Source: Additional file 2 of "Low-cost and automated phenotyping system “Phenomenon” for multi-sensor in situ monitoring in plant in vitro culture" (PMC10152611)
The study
The authors build a low-cost robot that moves a sensor head (RGB camera, laser distance sensor, micro spectrometer, thermal camera) over closed plant tissue culture vessels, and test how well it records plants over weeks without opening them.

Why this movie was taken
It demonstrates the RGB camera on wild-type (Col-0) Arabidopsis thaliana. Five seedlings, 10 days old at transfer, sit in one 500 mL vessel, viewed from above through clear PVC foil. These are the original colour images, with no fluorescent marker; Additional file 3 is the segmented version. The medium (B5, no growth regulators) is white because titanium dioxide was added. One image was taken every 4 h (six per day) for 16 days; the printed clock runs from 0 to 380 h. Room lights were on 16 h per day (7 am to 11 pm); night images used the robot's own lighting. Scale bar 10 mm.

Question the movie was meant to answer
Can plants be followed through a closed vessel, and how do their size, shape and position change over time?

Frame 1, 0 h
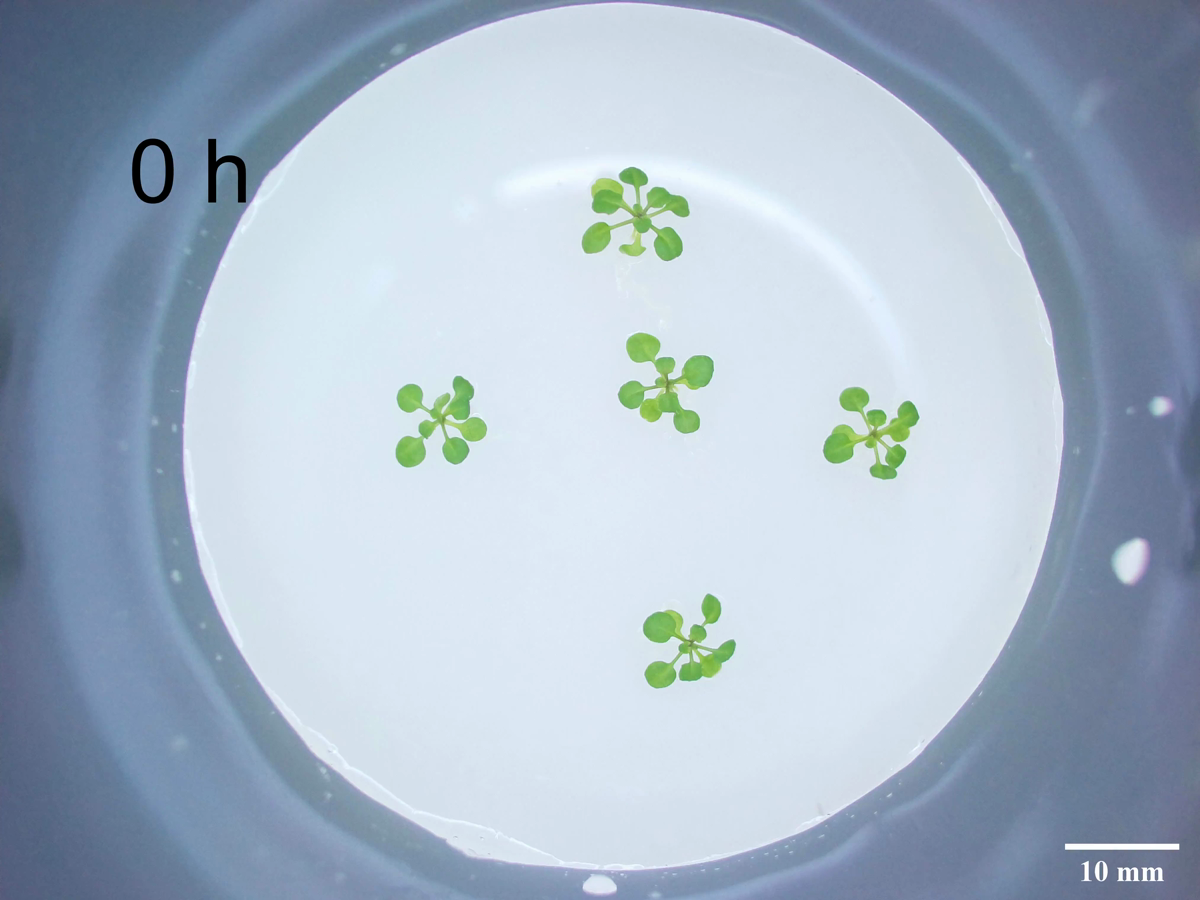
Each of the five Arabidopsis plants is a young vegetative rosette: a shoot apical meristem at the centre initiates leaves one after another in a spiral, while the stem between them barely elongates. Each new leaf grows first by division, then mostly by cell expansion as turgor stretches loosening walls, and its petiole carries the blade outward into light. Roots supply water and B5 minerals. In other work, Arabidopsis leaves also rise and fall daily under clock and light control, so the area seen from above mixes growth with posture. The series can follow both, every 4 h for 16 days, in a closed vessel where air is probably humid and gas exchange limited.

At 0 h the plants are established but small, about 8 to 9 mm across and well separated, so none shades another. Rounded, stalked juvenile leaves surround smaller ones at the centre, which shows that the meristems are producing leaves. The paler, low-lying organs are probably cotyledons, older and with less chlorophyll than the leaves. Faint pale strands on the medium beside the uppermost plant are probably roots not yet buried after transfer. No flowering stem is visible, and the blades look flat and green, with no obvious wilting from transfer.

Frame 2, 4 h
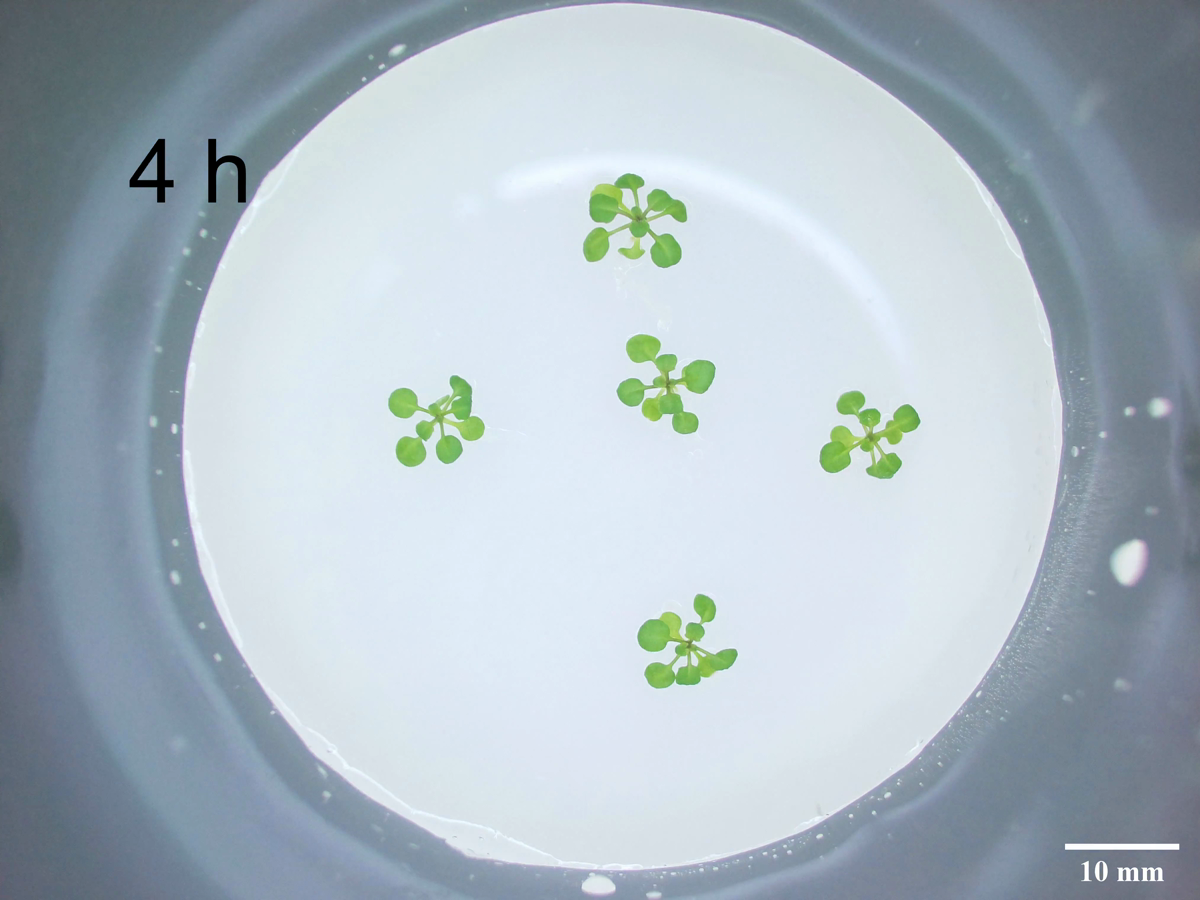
Over these 4 h the plants mainly change posture rather than size. Leaves swing by up to about a millimetre in the outer four rosettes, while the central plant and the vessel rim hardly move, so a camera shift is not the explanation. In the lowest plant, blades move apart and expose more of a pale cotyledon. In the uppermost, one blade looks foreshortened, as if tilted, while its neighbour presents a broader face. Unequal cell expansion on the two sides of the petioles, driven by turgor and clock- and light-regulated auxin in other work, could cause this. The rosette centres of the left and right plants also shift slightly, so recently transferred plants may be settling or tilting before roots anchor them firmly. One interval cannot separate these.

No new leaf is evident. Fine droplets have appeared around the vessel margin, supporting the earlier guess of humid air: water from the medium, and probably from leaf transpiration, is condensing there.

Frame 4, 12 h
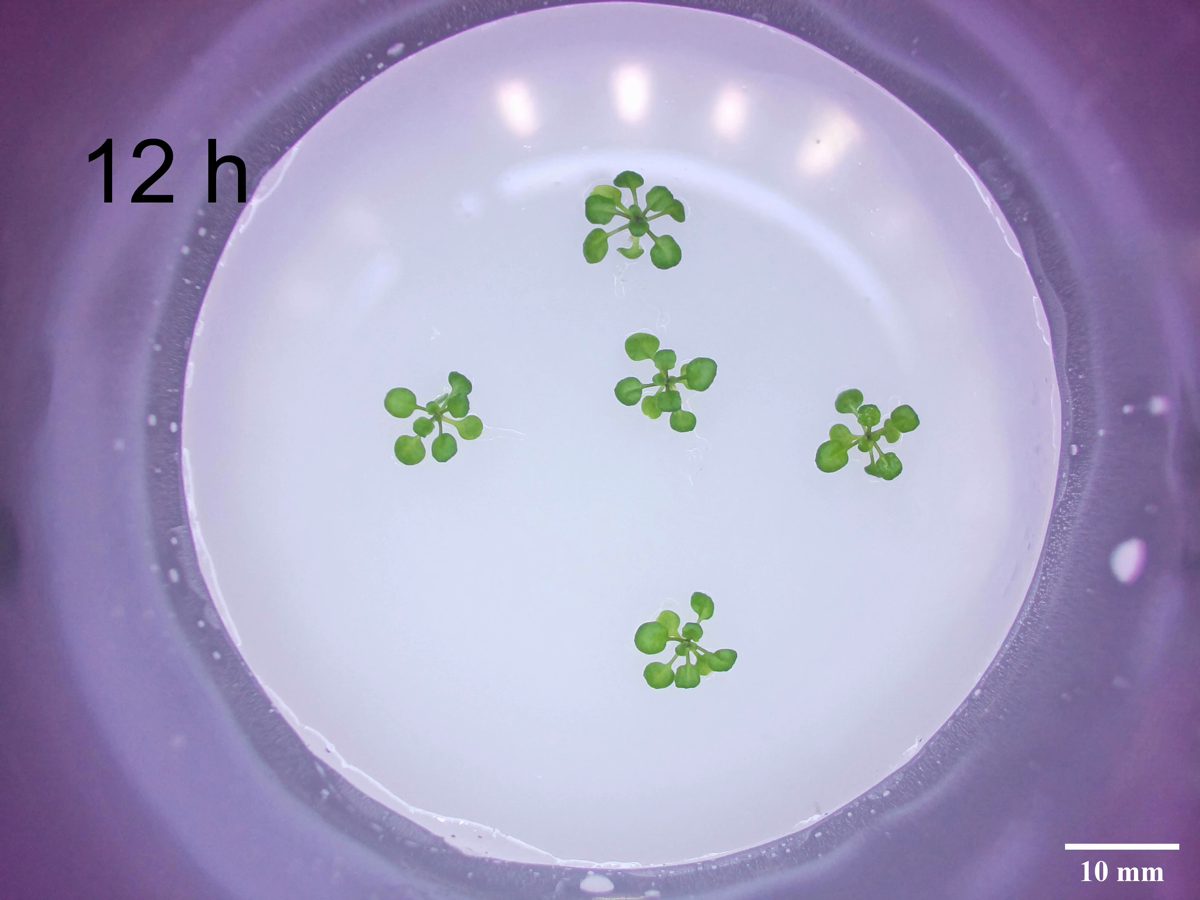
The rosettes change little over these 8 h. Every leaf can be followed in place, and the small offsets of a few tenths of a millimetre are close to the slight shift of the vessel rim. The larger leaf swings seen by 4 h have therefore not continued. At 12 h the scene is dimmer and a row of small lamps reflects in the foil, probably the robot's own night lights, so the plants have passed from day into night. The earlier swing therefore fell within the lit period and was not set off by darkness; settling after transfer or a daytime stage of a leaf rhythm could both explain it. The leaves' deeper green comes with the new lighting and is not evidence of added chlorophyll.

In other work, Arabidopsis leaves keep expanding at night on sugars from starch stored by day. Any such growth here is too small to measure with confidence. Pale strands, probably roots, show more clearly beside the left and central plants, but better contrast could explain that as well as elongation.

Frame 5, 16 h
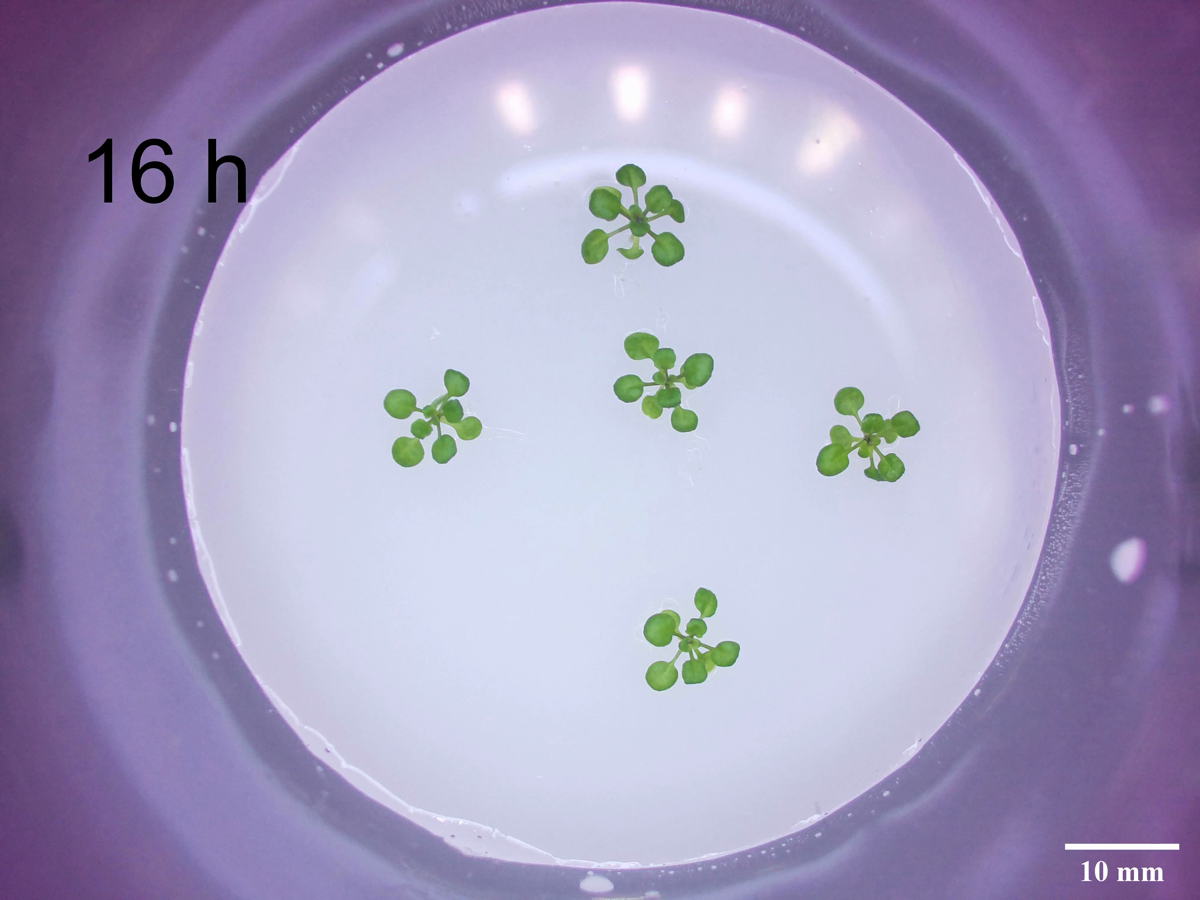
The rosettes are moving their leaves again, this time within the night, since both frames are lit by the robot and a lighting change cannot explain it. In the left plant, a blade that was tilted and partly hidden behind its neighbour now presents its full face on a clear petiole. The outermost blade of the uppermost plant likewise looks rounder. In the lowest plant, a large blade shifts inward by almost a millimetre and covers more of the pale cotyledon. The central plant changes least.

Because these leaves change angle in different directions while the total visible area rises by only about 2%, the change is mostly posture, with any real expansion hidden beneath it. Uneven elongation along the petioles, driven by turgor, is the probable cause. Leaves have now moved both in the light and in the dark, so neither lights-on nor lights-off is needed to start a swing; a daily rhythm remains possible.

Fine condensation has cleared from much of the left margin but persists on the right, probably because the wall temperature is uneven.

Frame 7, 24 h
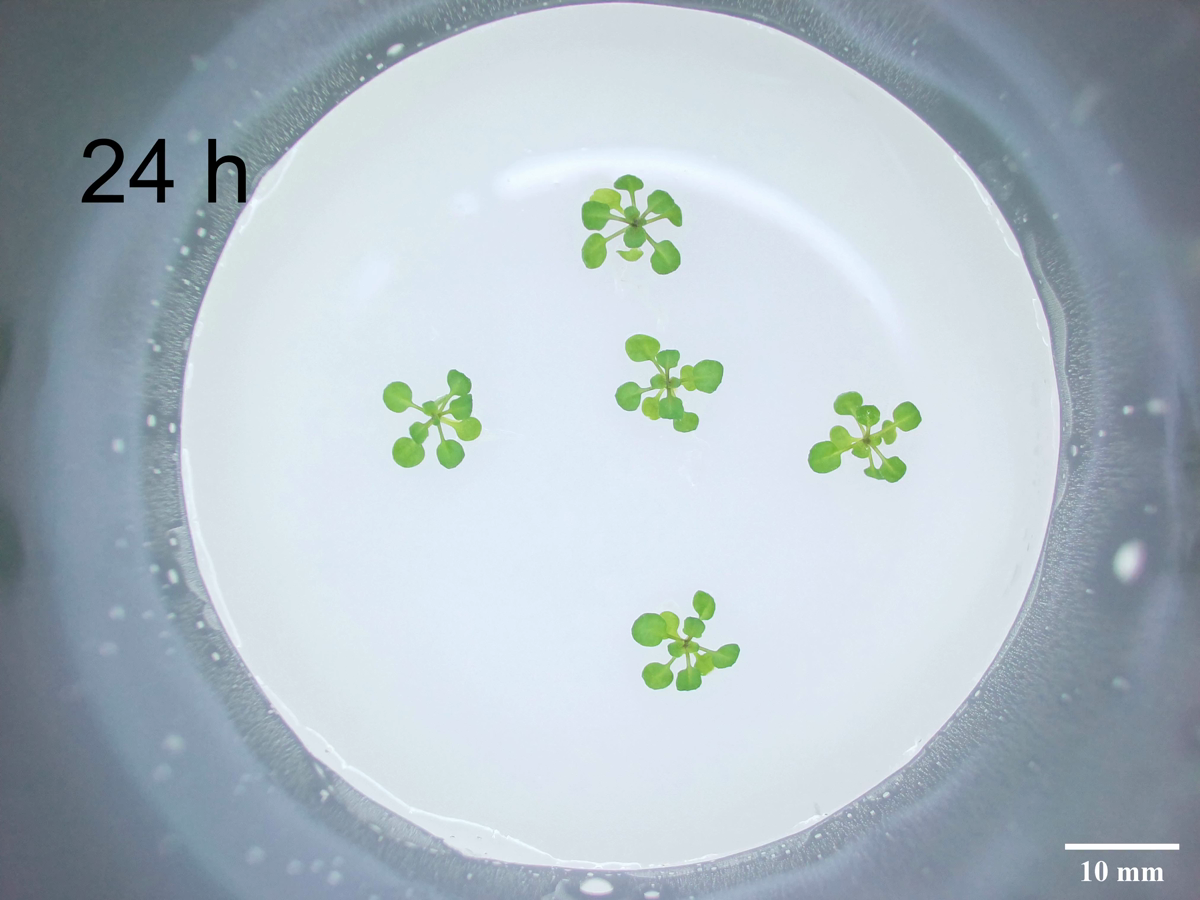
The rosettes have passed from night into the lit period, since the robot-light reflections are gone, and their leaves are changing posture again, mostly in the second half of the interval. The lowest plant swings its largest blade outward by nearly a millimetre and uncovers the cotyledon it had been hiding, reversing its night-time shift. The uppermost plant tilts its outermost blade until it looks foreshortened, and a neighbouring blade moves aside from another cotyledon. Both repeat what was seen at 4 h, 20 h earlier and also in the light, which strengthens the case for a daily leaf movement over settling alone; more cycles are needed to confirm it.

Growth is probably also under way: young inner leaves of the uppermost and central plants show broader faces, though unfolding or tilting could do this too. The leaves' paler green follows the lighting, not chlorophyll loss.

Dense condensation now rings the vessel wall some hours into the lit period. The lamps probably warm the medium and leaves, and the extra vapour condenses on a cooler wall.

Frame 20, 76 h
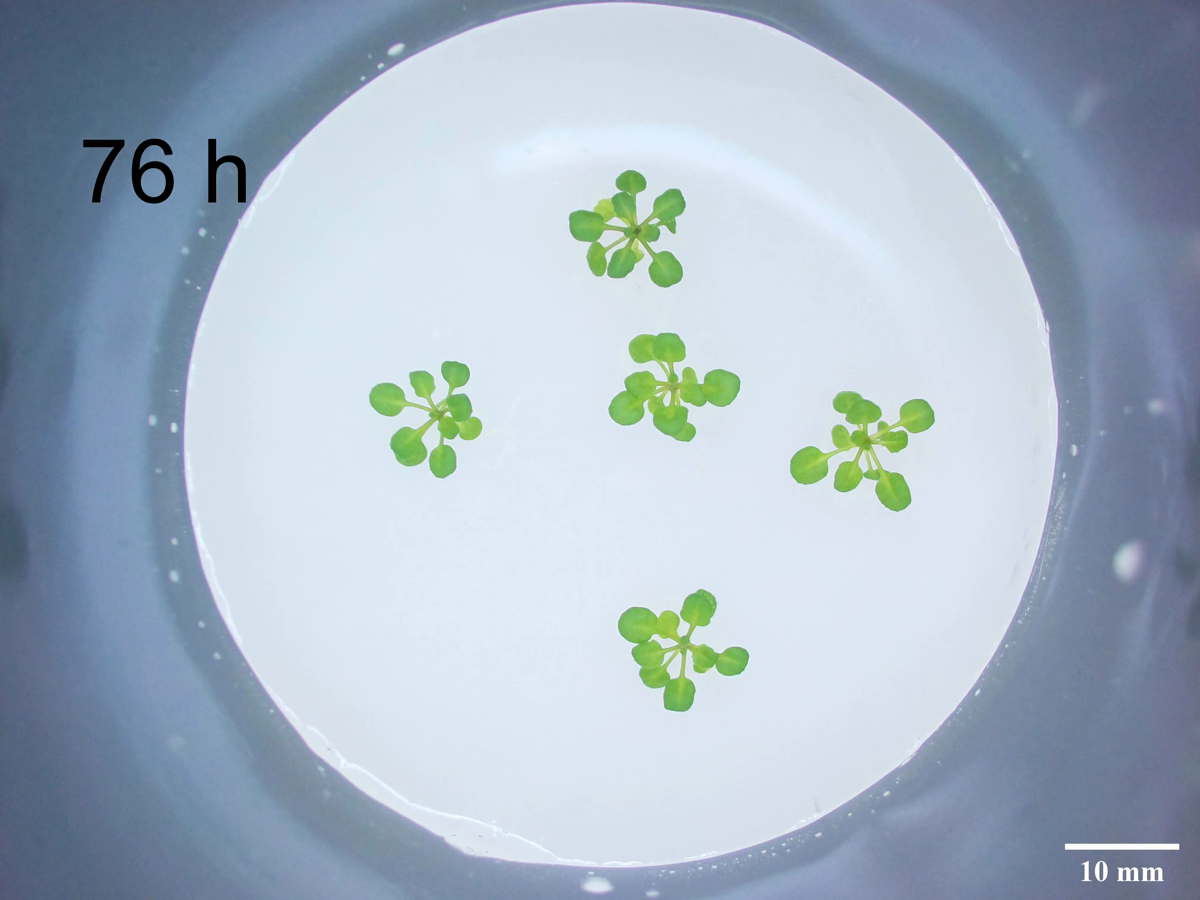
The plants have moved from posture changes to clear net growth. Over 52 h each rosette widens from about 9 to 10 mm to about 10 to 13 mm, and the leaf area seen from above rises by about 40%, while the vessel rim keeps its size, so this is real enlargement. Petioles lengthen and push blades outward, most obviously in the right plant, and many blades are broader. Turgor-driven cell expansion probably does most of this, fed by photosynthesis and medium nutrients.

Younger leaves are taking over from the meristem outward. In the left plant, a small inner leaf now carries its blade clear of the centre. In the lowest, a formerly small inner leaf overlaps an older blade; in the uppermost, another extends across a cotyledon. Increasing overlap means the view from above will miss some leaf area.

Leaves still swing between images, and visible area does not rise evenly. It is nearly flat from 52 to 56 h, before the night images at 60 and 64 h, then gains about 7% from 68 to 76 h in the next lit period. Leaf tilt, a daily rhythm of expansion, or both could cause this.

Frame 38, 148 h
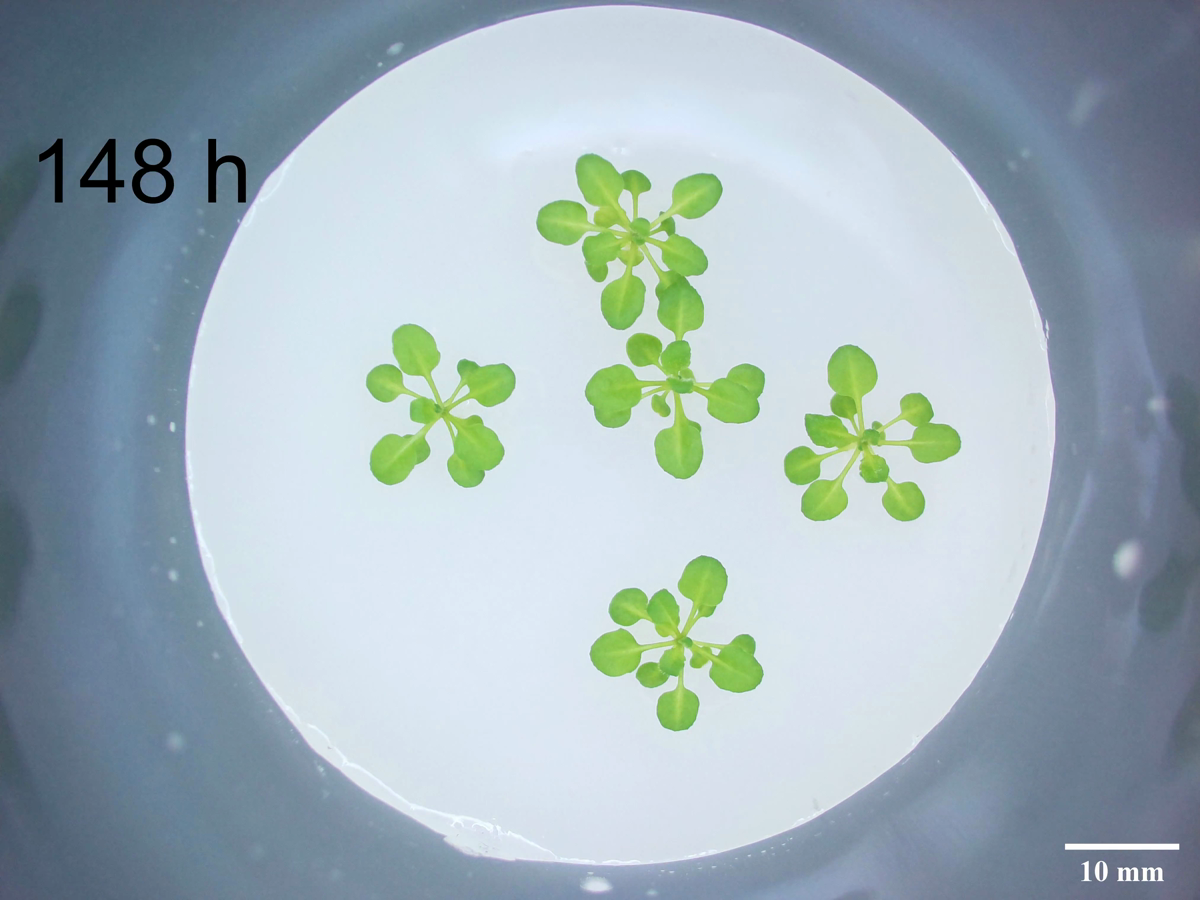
The rosettes are in sustained vegetative growth, widening from about 10 to 13 mm to about 13 to 16 mm in three days, while their visible leaf area about doubles, faster in proportion than over the first three days. Both images fall at the same point in a 24 h cycle, so posture should bias the comparison little. Newer leaves probably drive most of the gain, as division and then turgor-driven expansion carry large blades outward on longer petioles. These blades are oval, some with slight marginal teeth, unlike the rounder early leaves, which suggests the juvenile-to-adult transition. Fresh leaves fill the centres with no flowering stem visible.

The daily movement is now well supported. Visible area slips about 4% between 124 and 128 h, stays low through the night images at 132 and 136 h, and is almost a fifth higher by 144 h. Leaves probably rise, then spread again. The drop begins while the lamps are still on, so darkness cannot be its trigger and the clock may time it. In other work, wild-type leaves in 16 h days stand highest at night (PMC13578868).

By 120 h the central plant had laid a blade over one of the uppermost plant's leaves. This may locally shade it, and top-view area now misses the hidden part.

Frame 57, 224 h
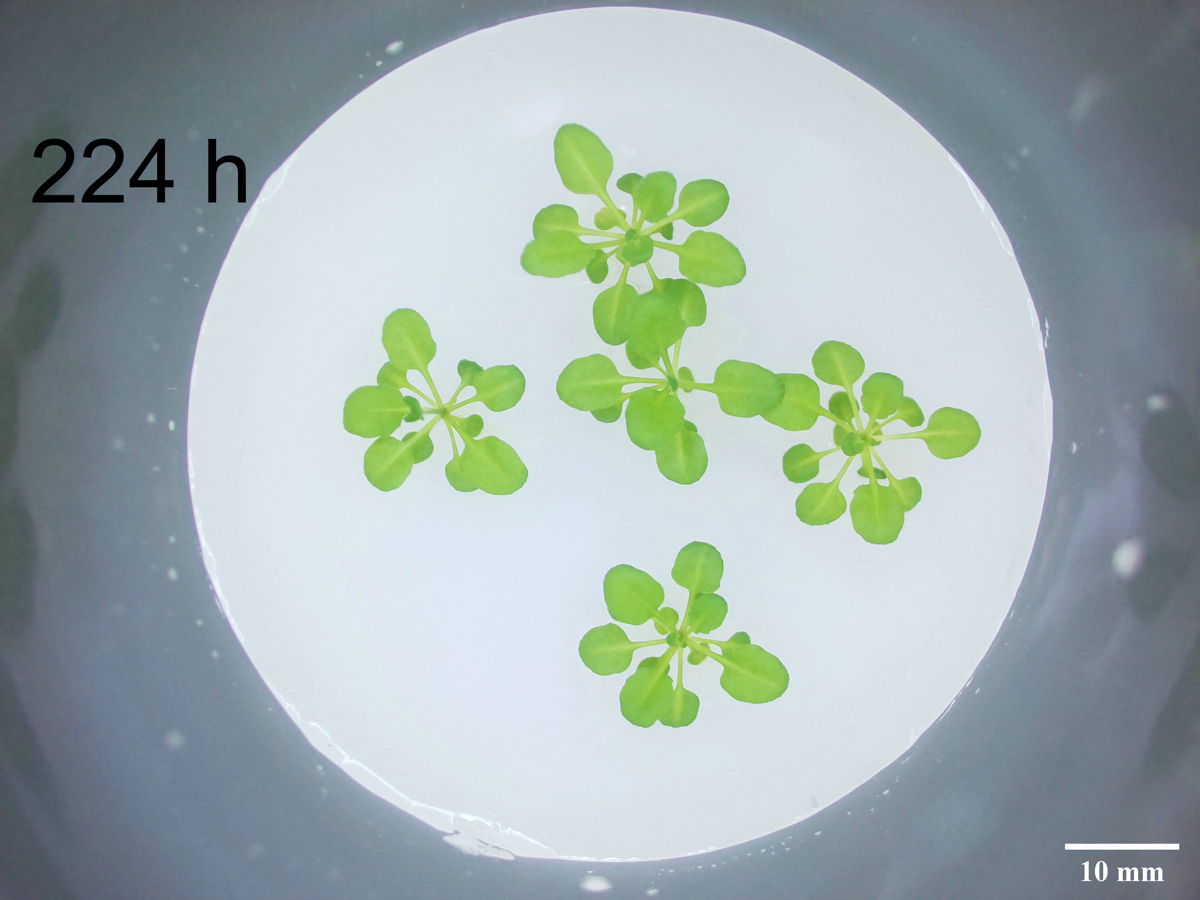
The rosettes are still growing and now crowd their neighbours. They widen from about 13 to 16 mm to about 16 to 20 mm, with large blades on long petioles. Visible area rises by about 45%, proportionally less than over the previous three days, though leaves that overlap are missed. In the central plant, new blades from the apex have expanded over older leaves and onto the uppermost plant.

The left plant's stem is probably beginning to elongate. Its cluster of youngest organs sat about half a millimetre from the rosette centre at 148 h and lies nearly 3 mm out at 224 h, carried together on a pale stalk. This could be the start of bolting, but no flower bud is visible. The other apices stay within their rosettes.

The daily leaf movement recurs: blades were drawn in and foreshortened in the night images at 204 and 208 h, then spread by 216 h. Leaves of the central and right plants touched by 192 h, parted from 200 h through the night, and overlap again at 216 to 224 h.

In other work, shade, or a touch at the leaf tip (PMC10511701), promotes leaf raising, and shade also lengthens petioles. Such responses are possible here, but the isolated left and lowest plants enlarged too, so growth alone could explain the reach.

